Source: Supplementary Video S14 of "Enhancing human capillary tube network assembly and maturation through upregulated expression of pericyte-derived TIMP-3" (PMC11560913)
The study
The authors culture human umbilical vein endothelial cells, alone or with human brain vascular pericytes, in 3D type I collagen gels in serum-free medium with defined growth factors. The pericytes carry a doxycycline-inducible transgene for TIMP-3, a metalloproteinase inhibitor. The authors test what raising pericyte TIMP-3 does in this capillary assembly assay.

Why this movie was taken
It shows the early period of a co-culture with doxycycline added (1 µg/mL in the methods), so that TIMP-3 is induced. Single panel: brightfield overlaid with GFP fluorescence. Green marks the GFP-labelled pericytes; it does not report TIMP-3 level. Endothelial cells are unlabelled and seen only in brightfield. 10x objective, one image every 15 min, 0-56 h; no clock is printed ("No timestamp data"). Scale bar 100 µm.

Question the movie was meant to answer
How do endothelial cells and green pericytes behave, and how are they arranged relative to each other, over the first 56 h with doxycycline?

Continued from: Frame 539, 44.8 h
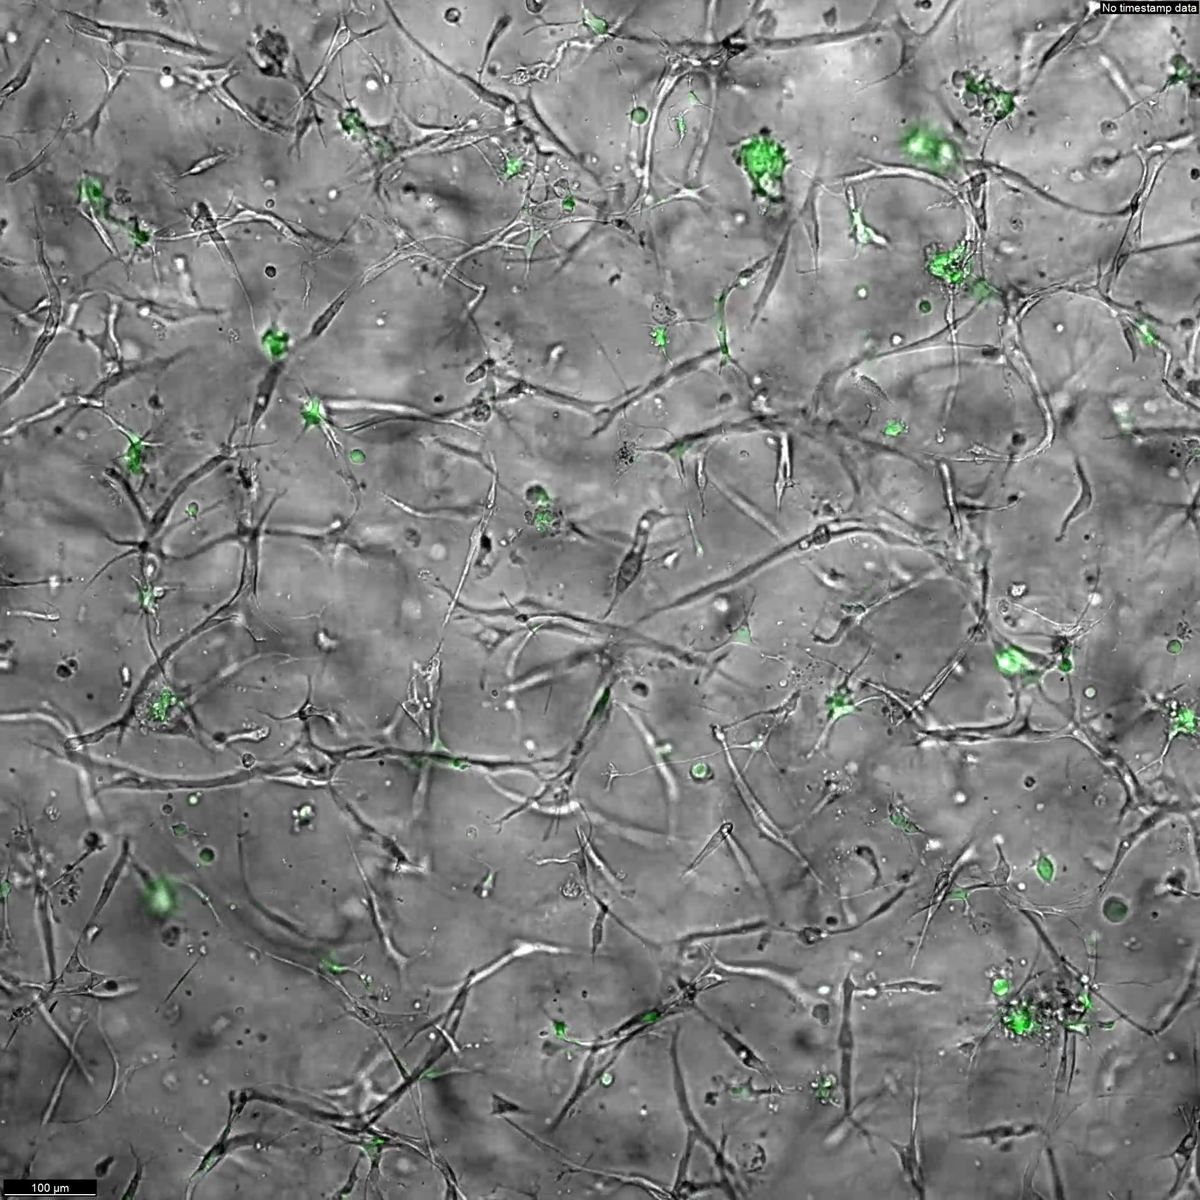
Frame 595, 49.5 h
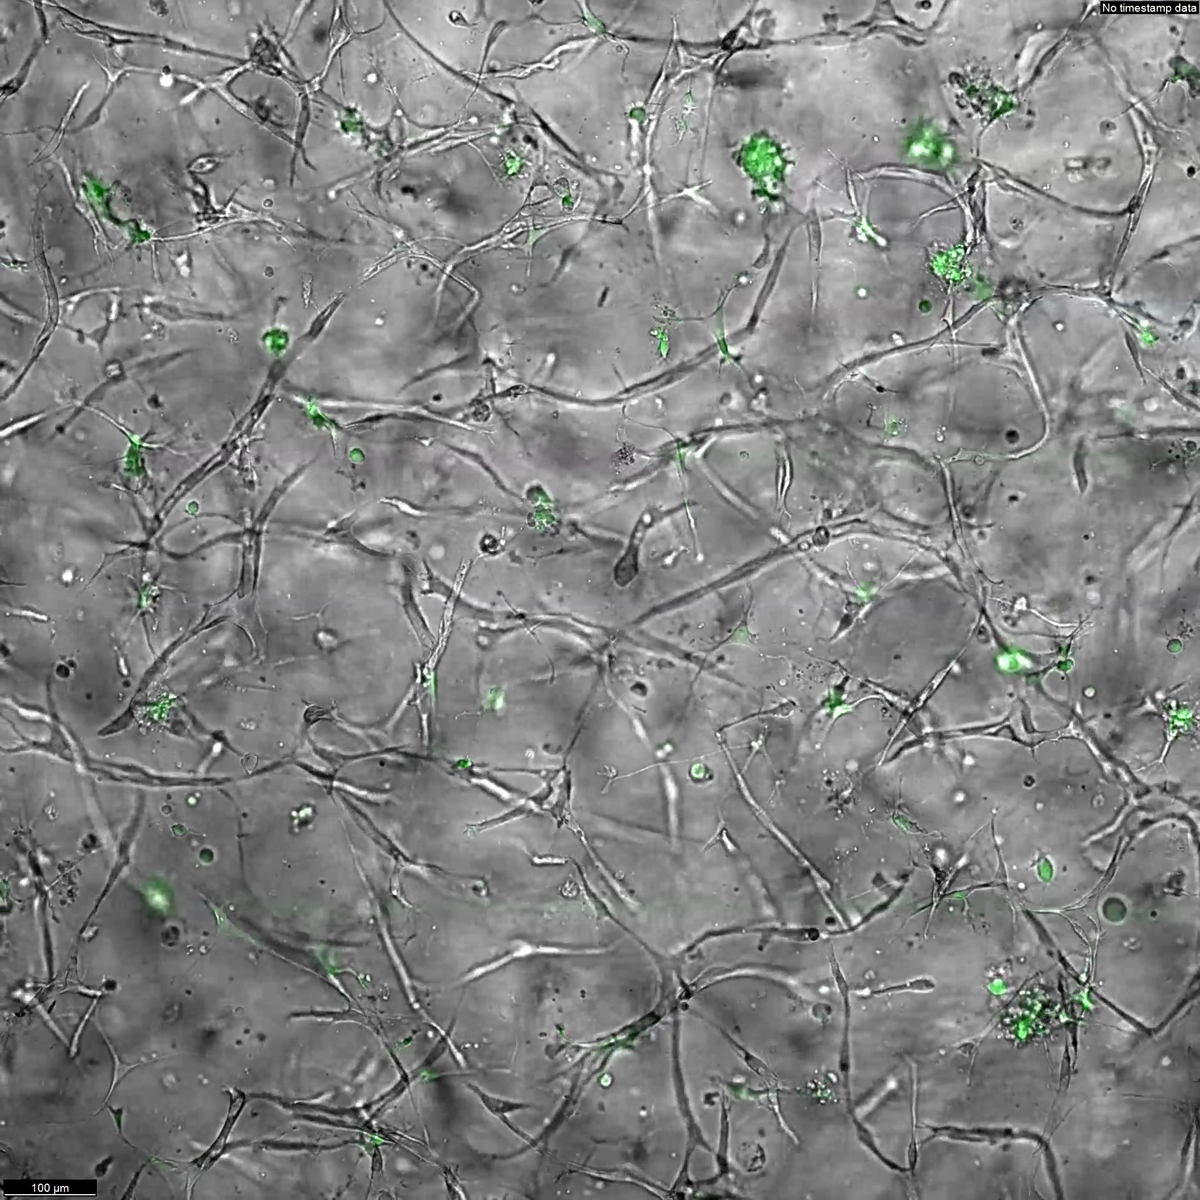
The endothelial cells are consolidating more cords into a connected network, although older connections still fail. Right of centre, a cord extends toward a nearby vertical segment and by about 47.9 h joins it in a smooth bend, while the adjoining loop persists. On the left, separate pieces become a thick, straight oblique cord. Below centre, a descending cord reaches a branched hub, but a neighbouring arch is cut off as a short segment, and a left-hand branch ends bluntly where it met the lower path. Anchored junctions probably align collagen and guide new joins as tension breaks weaker ones. Open lumens remain unproven.

The pericyte alignment I described at 44.8 h was partly transient: the elongated cell below centre is no longer visible there, perhaps having moved or left focus, and one body on the left-hand path is now compact. But beside it, a pericyte spreads up the strand that rises from this path at about 45.5 h and still lies along it at 49.5 h, so some alignment lasts hours. One near the hub also stays stretched along a cord, and a pericyte sends out several arms beneath the central arch. The large clumps stay put, so visible coverage remains sparse as the endothelial network grows.

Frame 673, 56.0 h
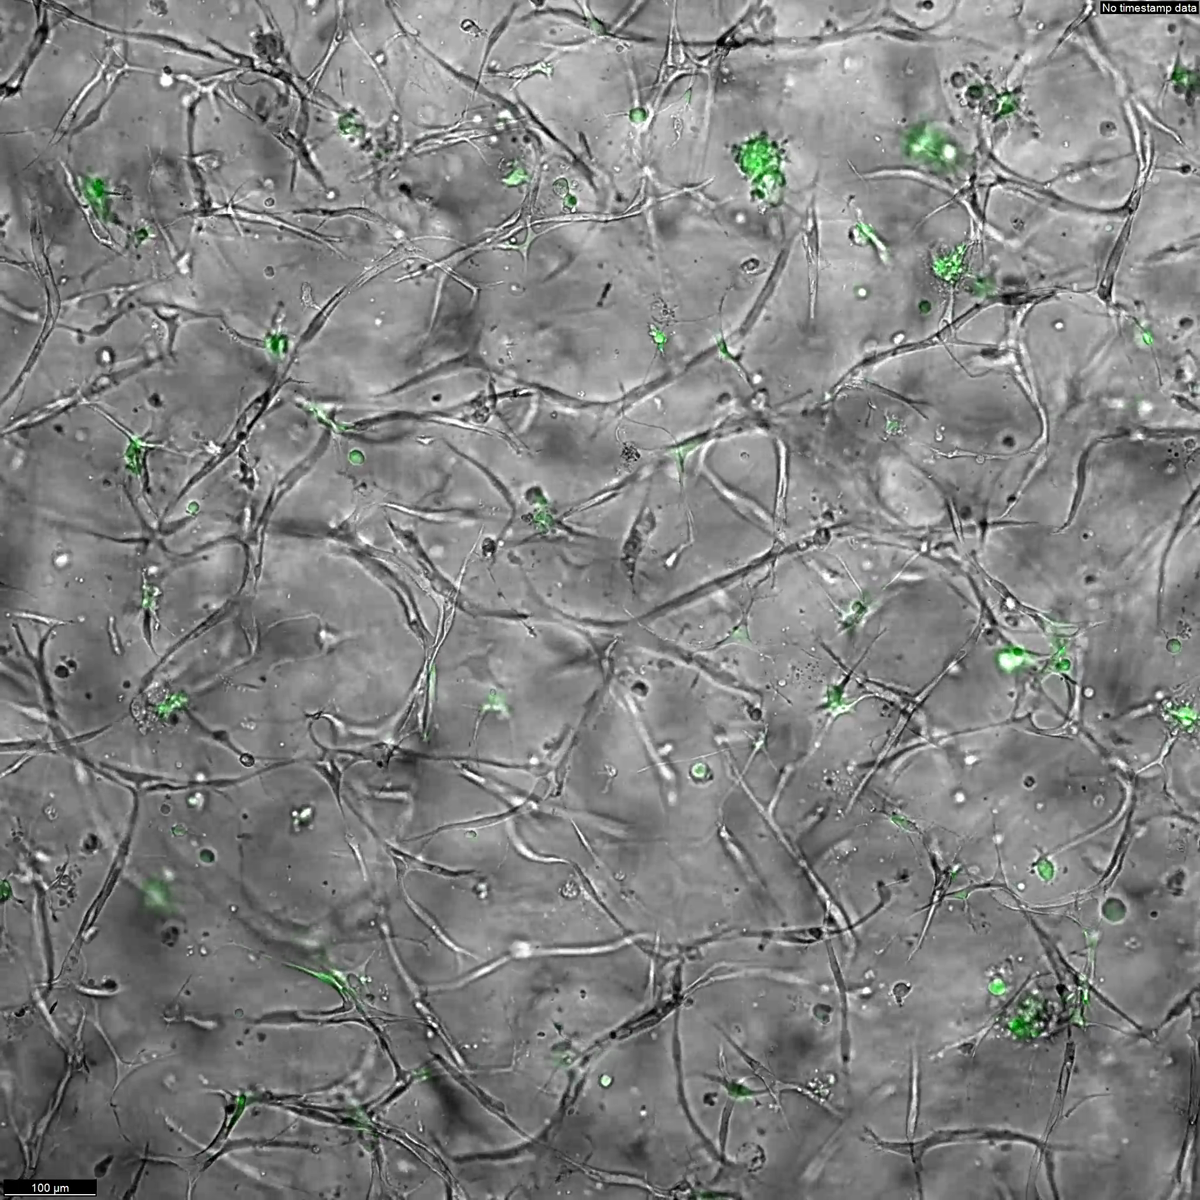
The endothelial cells end the movie with longer, more connected cords, and joining outpaces breakage. On the left, the thick oblique cord extends past its blunt tip into the upper network, while separate pieces beside it become one curved path. Right of centre, a short free segment joins the cord above by about 50.6 h, then reaches the central cord below, closing a loop. Another isolated segment bends into a neighbouring cord by about 52.8 h. The smooth join I described at 47.9 h was not durable: its loop opens, leaving a thin strand. Adhesion and aligned collagen probably favour the surviving routes. Smooth parallel walls suggest tubes, but open lumens remain unproven.

The pericytes remain sparse on cords, but one alignment is durable: the pericyte that spread along the strand above the left-hand path at about 45.5 h still lies along it at 56 h. At lower left, several stretch along or between cords. In contrast, the compact body on the left-hand path fades by about 53.5 h, the one near the hub loses its elongated profile, and large clumps stay put. Doxycycline therefore permits network assembly and some lasting pericyte association; only the control can show whether TIMP-3 slows assembly or limits coverage.

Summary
Endothelial cells and GFP-labelled pericytes begin as scattered, mostly round cells in collagen. In related cultures, integrin traction, MT1-MMP proteolysis and vacuole fusion build endothelial tubes, and pericytes are recruited along them (PMC9441561). Here the endothelial cells extend and retract branched protrusions over 0-5 h, form short cords by about 10 h, and lengthen and branch them by 15-25 h. Between about 25 and 35 h breakage catches up with joining, and even the long-lived central cord fails. Fragments reconnect from about 36 h, and by 56 h long branched cords and loops span the field. Survival of a link probably depends on adhesion and collagen alignment outlasting contractile tension. A wide central segment holds a sharply bounded pale compartment for about 5 h (31.5-36 h), the best lumen candidate, before it breaks into smaller ones; open lumens are not shown.

The pericytes change shape throughout, yet many stay near where they were embedded, and their large clumps become spiky and persist. A few reach cords: one touches the first central cord at 7.5-9.5 h and lets go, one moves out of the gel onto a cord between about 33.5 and 37 h, and one lies along a strand from about 45.5 h to the end. One round pericyte loses all its GFP at about 11 h while its body remains, probably by lysis.

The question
The movie answers the question partly. With doxycycline, endothelial cells progress from single cells (0 h) and probing cells (4.5 h) to separate branched cords (24.5 h) and a more connected but still changing network (37.5 and 56 h). Visible pericytes remain mostly compact, spiky or clumped; they touch cord ends and junctions, and only a few stretch along cords, some of them for hours. Most cord length lacks visible GFP, but that overstates the gap: total GFP signal falls to about a third by 5.5 h and about an eighth by 56 h, and at least one pericyte stays attached near the central cord after its GFP has become undetectable. In the matching culture without doxycycline GFP fades similarly, large clumps also persist and cords also rearrange, but by 50-56 h more of the visible pericytes appear to sit at cord junctions or string along thick cords. That fits reduced recruitment with TIMP-3, but it is one field each, judged by eye, and cannot prove the cause.

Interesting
First, large pericyte clumps persist for 56 h while cords grow around them. Because clumps also persist without doxycycline, TIMP-3 is probably not needed to explain this; strong mutual adhesion or poor health could. In the control, though, clumps sit where cords converge, so their engagement with cords may differ. Confidence is high in the persistence and low in that difference. N-cadherin blockade, viability dyes and replicate fields would test it.

Second, some pericytes become invisible. A forked pericyte loses its GFP between about 5 and 30 h but keeps its body and arms, whereas motionless round GFP bodies, perhaps dead cells or fragments, lose about half by 5.5 h and then mostly level off. Bleaching or display explains the early drop; later loss in thin cells may reflect dilution or reduced expression. I am confident of the fading, not its cause. A nuclear label or final NG2 and CD31 staining would give true coverage.

Third, endothelial cords break after hours of stability, and fragments are reused: the wide segment left by the central failure gains a new connection by about 36.7 h. In related cultures, tunnels once formed let endothelial cells remodel without MT1-MMP (PMC9441561), so residual tunnels or aligned collagen could guide repair even under TIMP-3. Confidence in the remodelling is high, though focus may affect individual links; the mechanism is a guess. Collagen reflection imaging, labelled junctions and cutting cords with a laser would test it.

